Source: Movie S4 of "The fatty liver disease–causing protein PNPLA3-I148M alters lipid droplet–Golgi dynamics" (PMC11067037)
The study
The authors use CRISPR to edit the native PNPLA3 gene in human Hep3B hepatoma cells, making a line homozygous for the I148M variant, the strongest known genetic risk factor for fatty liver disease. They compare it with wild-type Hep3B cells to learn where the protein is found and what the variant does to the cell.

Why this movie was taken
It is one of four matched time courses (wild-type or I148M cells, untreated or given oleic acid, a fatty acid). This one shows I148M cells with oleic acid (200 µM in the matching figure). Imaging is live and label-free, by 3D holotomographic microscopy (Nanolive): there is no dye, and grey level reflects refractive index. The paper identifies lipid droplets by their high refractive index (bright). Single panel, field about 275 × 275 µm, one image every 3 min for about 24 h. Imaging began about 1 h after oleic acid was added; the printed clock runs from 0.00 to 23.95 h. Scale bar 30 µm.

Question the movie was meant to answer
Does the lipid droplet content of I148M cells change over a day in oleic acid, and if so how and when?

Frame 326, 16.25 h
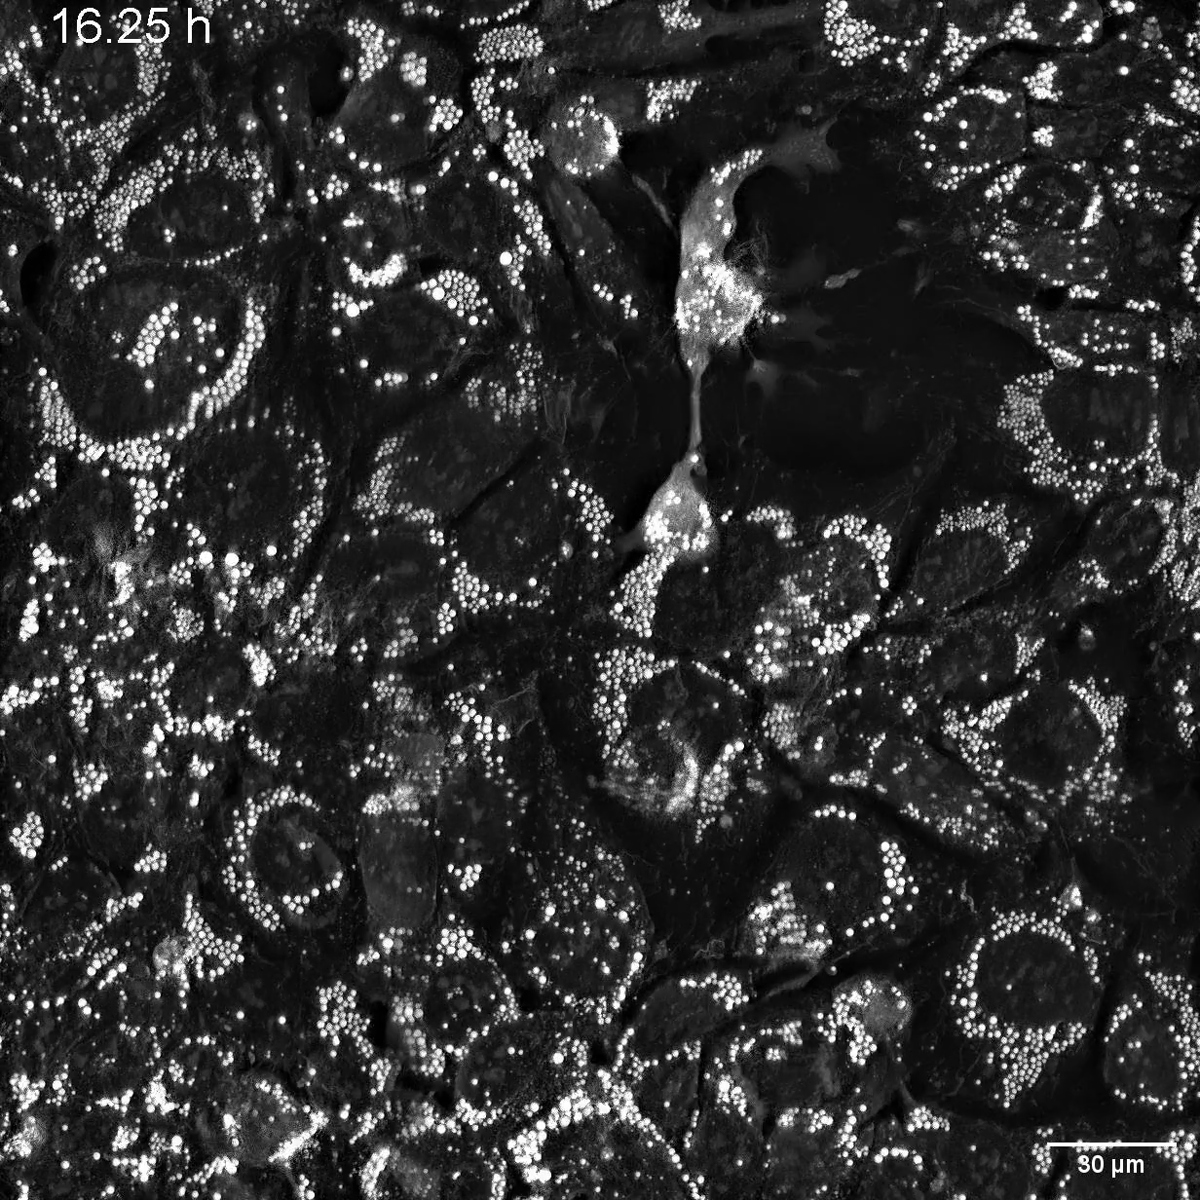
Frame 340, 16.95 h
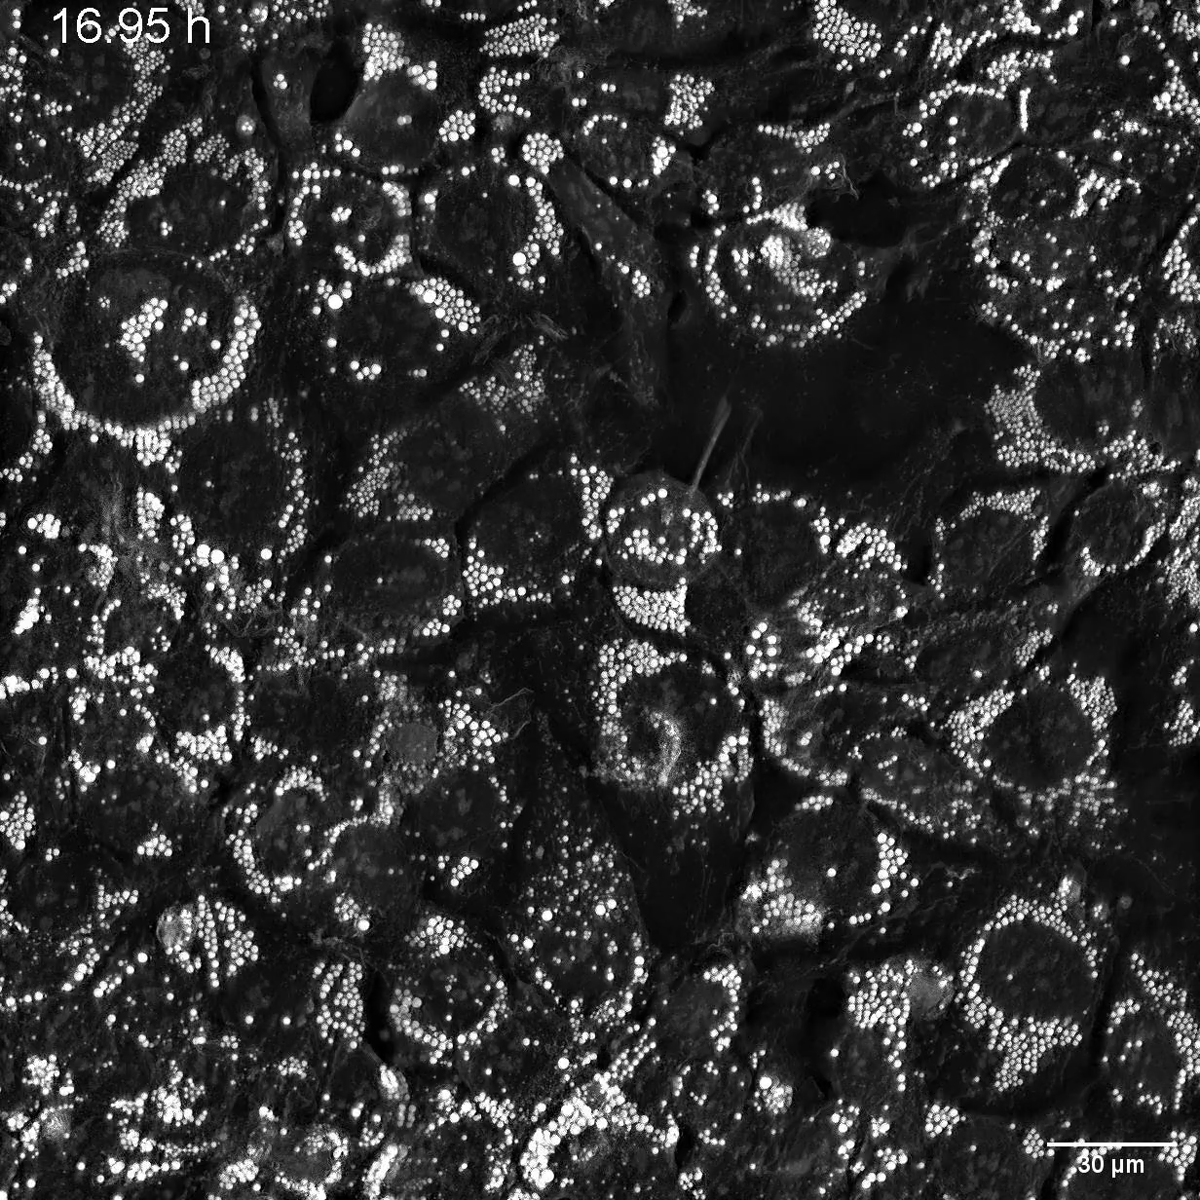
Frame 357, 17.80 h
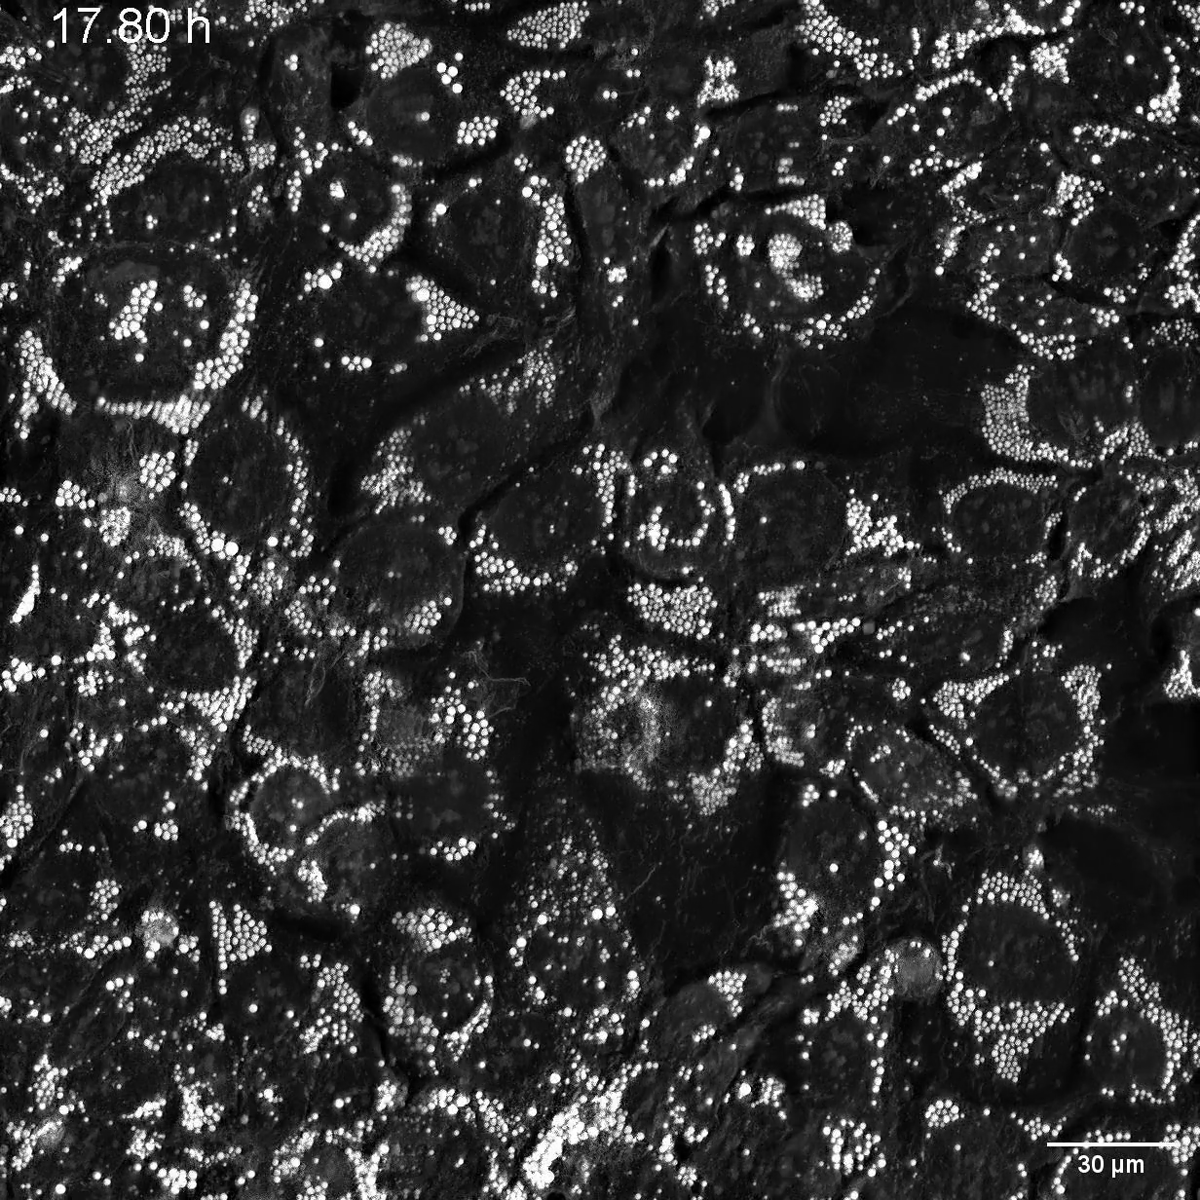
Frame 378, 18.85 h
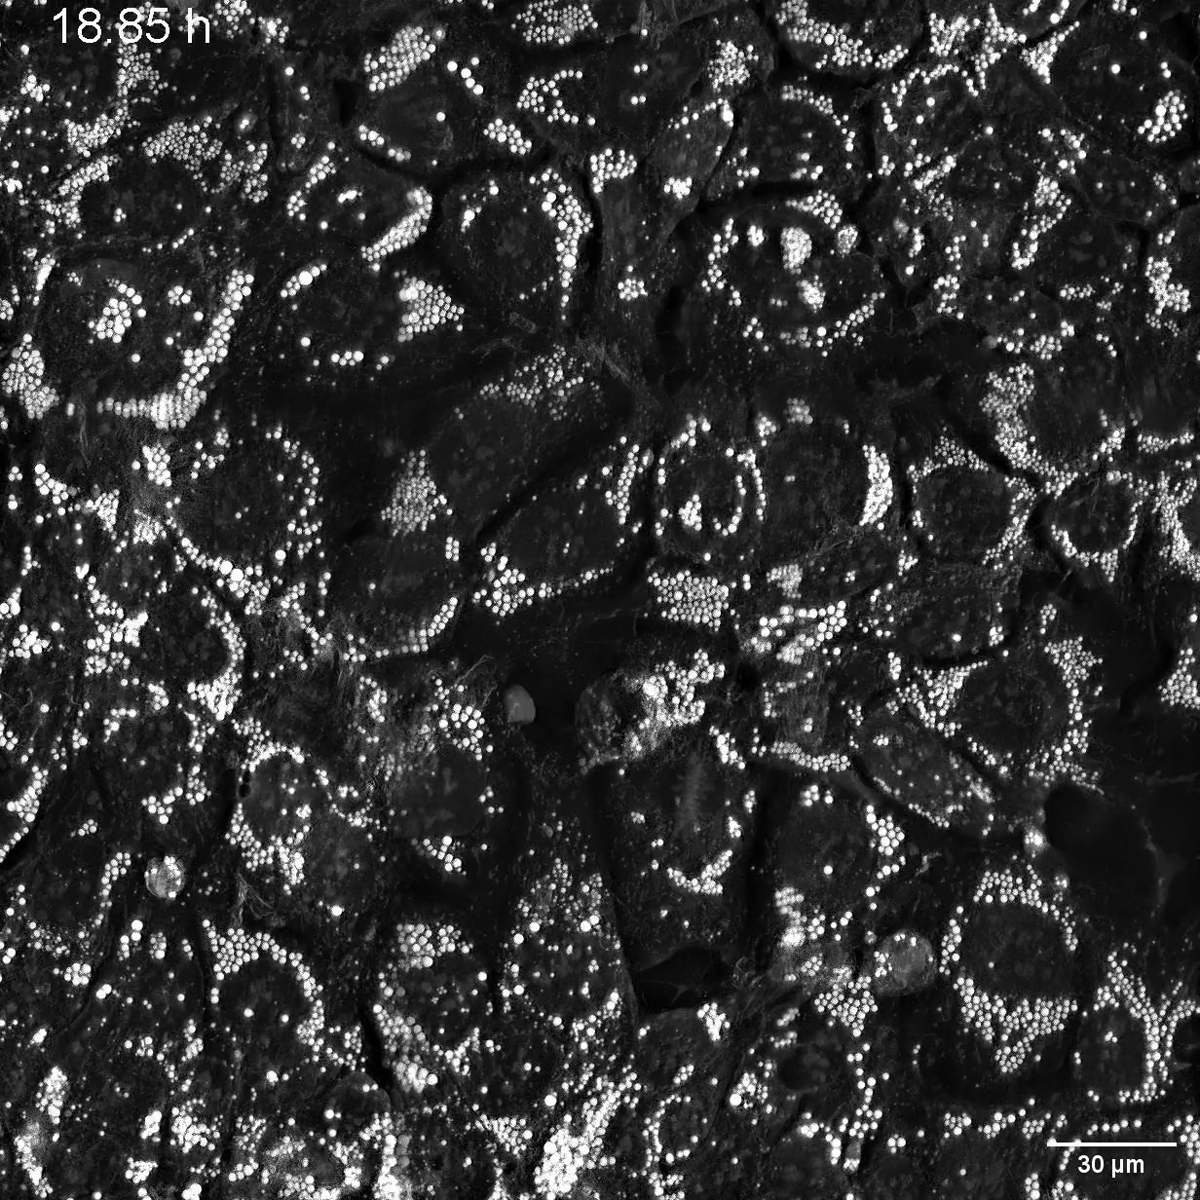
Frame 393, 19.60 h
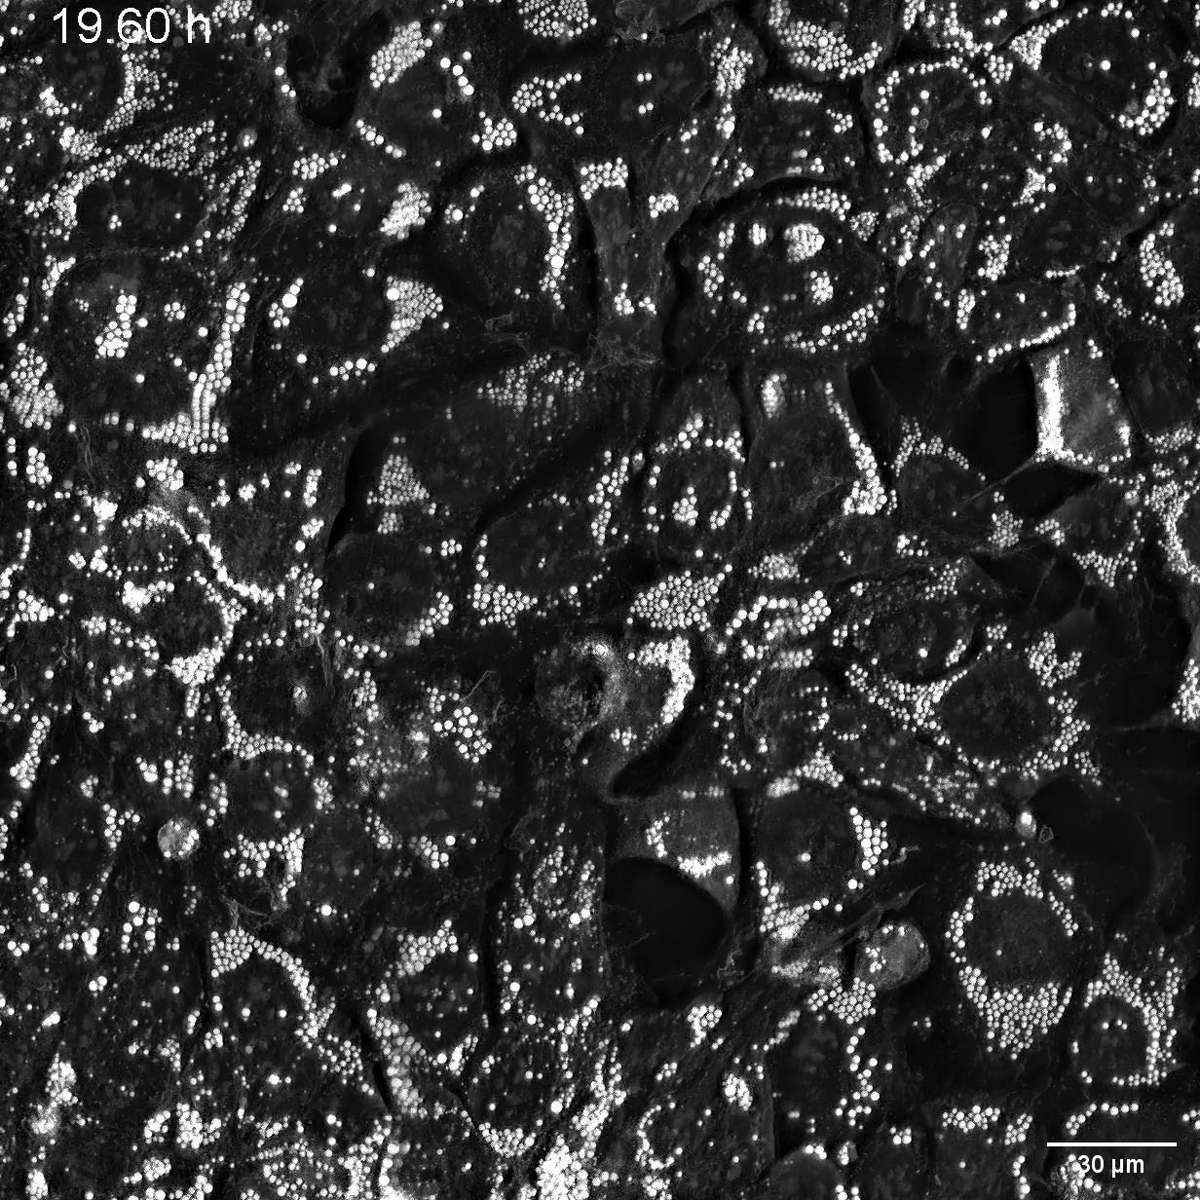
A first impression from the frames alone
A compact droplet clump appears inside the apparent nuclear region after division and stays there for about 7 h. Frames: at 13-14.3 h the mother cell had a droplet ring around a nearly empty centre. After cleavage near 16.05 h, the upper daughter flattens into a ring with a dense clump at its middle by 16.95-17.1 h. By 20.45 h the clump resolves into two or three compact bodies inside a smooth round outline, still present at 23.95 h. Knowledge: nuclear droplets occur in hepatoma cells and hepatocytes, and organelles can be caught when the envelope re-forms. Inference: mitosis may have moved cytoplasmic droplets into the nucleus, or into the hole of a ring-shaped nucleus. The earlier summary noted the cluster but did not link its appearance to the division. Droplets lying above the nucleus remain at least as likely. The cell also sits near a probable tile seam, which could duplicate blobs.

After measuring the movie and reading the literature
Fat droplets clump over daughter nuclei after division
When one large liver-cancer cell divided, the ring of fat droplets around its middle collapsed, and clumps of droplets then stayed over the apparent nuclear area of both daughters for about seven hours, but this flat movie cannot tell whether they lie inside, above, or in a fold or hole of the nucleus.

What cannot be tested comes first: this is a 2D movie with no nuclear marker, the way the 3D data were flattened is not stated in the passages read, and single droplets could not be followed through mitosis. Cause and depth are therefore inferred.

What is seen, in one division: a large I148M cell in oleic acid carries a ring of droplets around an almost empty centre (1-3 droplet peaks plus a granular body). It rounds up, the ring collapses into the round cell, and it cleaves at 16.00-16.10 h. As the upper daughter flattens, droplets lie right across it from 15-30 min. Many settle into a new outer ring, but a central arc remains at about 35-70 min. By about 1.75-2.5 h the arc has become two compact bodies beside a third. All three last to the end and move with the cell, with separations varying by 6-9% (SD), although the group turns and is not rigid. They lie inside a smooth oval outline, probably the nucleus. Each body is a cluster of droplets about as large as those in the ring. The lower sister also keeps an inner clump, so 2 of 2.

The tile seam runs through this cell and doubles droplets by about one droplet width. It exaggerates the largest cluster but cannot create the three.

Counts against a mitotic mechanism: 0 of 3 other judged division sites in this movie made a compact clump, with 2 more not scorable, and one large cell has a central droplet group throughout with no division on screen. One S2 daughter had a loose, passing group; none was noted in S3; divisions in S1 were not surveyed.

The favoured reading, at about 70%, is cytoplasmic droplets displaced at mitotic rounding that stayed over, under or in a shallow groove of the nucleus. Live work in Huh7, the nearest paper opened, found few nuclear droplets just after mitosis and recovery over hours, which argues against nucleoplasmic droplets here. Trapping at envelope re-formation has been proposed and toroidal nuclei enclose cytosolic material, so a pocketed or ring-shaped nucleus remains a minority reading.

The text passages, Fig. 1 and supplement search show mean droplet content only. Stepping through z in the original stacks for both sisters at 20-24 h would be the decisive test.

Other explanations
(1) Droplets in the hole or deep cytoplasmic pocket of a toroidal or lobed daughter nucleus, about 18%. For: arc-to-compact change, lasting geometry, timing at mitotic exit; toroidal nuclei have a void encompassing cytosolic components (PMC10822581). Against: no DNA or envelope marker, three clusters rather than one hole, one division. (2) True nucleoplasmic or nucleoplasmic-reticulum droplets, trapped or newly made, about 5%. For: known in oleate-treated hepatoma cells; trapping after mitosis was proposed (PMC5268491); cluster area and peak count rise over time. Against: Huh7 daughters just after mitosis have few nuclear droplets and regain them over hours (PMC6349838), whereas this clump is there from flattening and its droplets are ring-sized. (3) Droplets of an overlapping neighbour, about 5%: the upper neighbour divided at the same time and touched the daughter (f321-332), but a droplet group of its own stays separate above and the sister has a clump too. (4) Tile-seam duplication as the whole cause, about 2%: real ghosting, but only of about one droplet width. Percentages are judgements, not measured.

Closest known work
Nearest opened: PMC6349838 (passages), live imaging of oleate-treated Huh7 through mitosis with envelope and chromatin markers; nuclear droplets are few just after mitosis and return over hours. Same: hepatoma, oleate, division. Differs: markers, and opposite timing. Left as new: an immediate, lasting clump of ring-sized droplets over both sister nuclei in one division, with location unproven. PMC5268491 (opened, passages): nuclear droplets in oleate-treated HepG2 and rat hepatocytes; proposes trapping when the nuclear membrane forms. Differs: fixed cells, a model only. PMC10822581 (opened, passages): toroidal nuclei with a void holding cytosolic components; no lipid droplets in the passages read. PMC6922317 (opened, passages): holotomography of droplets and of cell division, separately. PMC10133345 (abstract only): nucleoplasmic droplets and cytoplasmic droplets in nuclear invaginations in human liver. PMC10120019 (abstract only): droplets deform hepatocyte nuclei.

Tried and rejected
Against my reading or weaker than first stated: the cluster group is not rigid (separations up to about 22% from mean, axis turn about 20 degrees) and ring droplets were not tracked as a control; total cluster area rises from about 62 to 101 um2 and peaks from 18 to 34, which pure inheritance without droplet growth would not give, although droplets grow generally in oleate (Fig. 1D) and M crosses the seam; one L diameter estimate was 2.37 um (f385) against 1.30-1.49 um in other frames; droplets are slightly closer together in clusters than in the ring in most frames. Saturation and ghosting limit these sizes. The mother's centre was not quite empty: a granular body lay at the ring's inner edge, and a similar granular body lies beside the upper daughter; its nature is unknown. Rejected: seam duplication as full cause. Failed or limited: first tracking/seam script returned nothing and was redone; first division detector was too loose, the stricter one still mixes dividing, dead and crowded cells, so no rates. Not testable here: z position, nuclear identity, genotype effect.

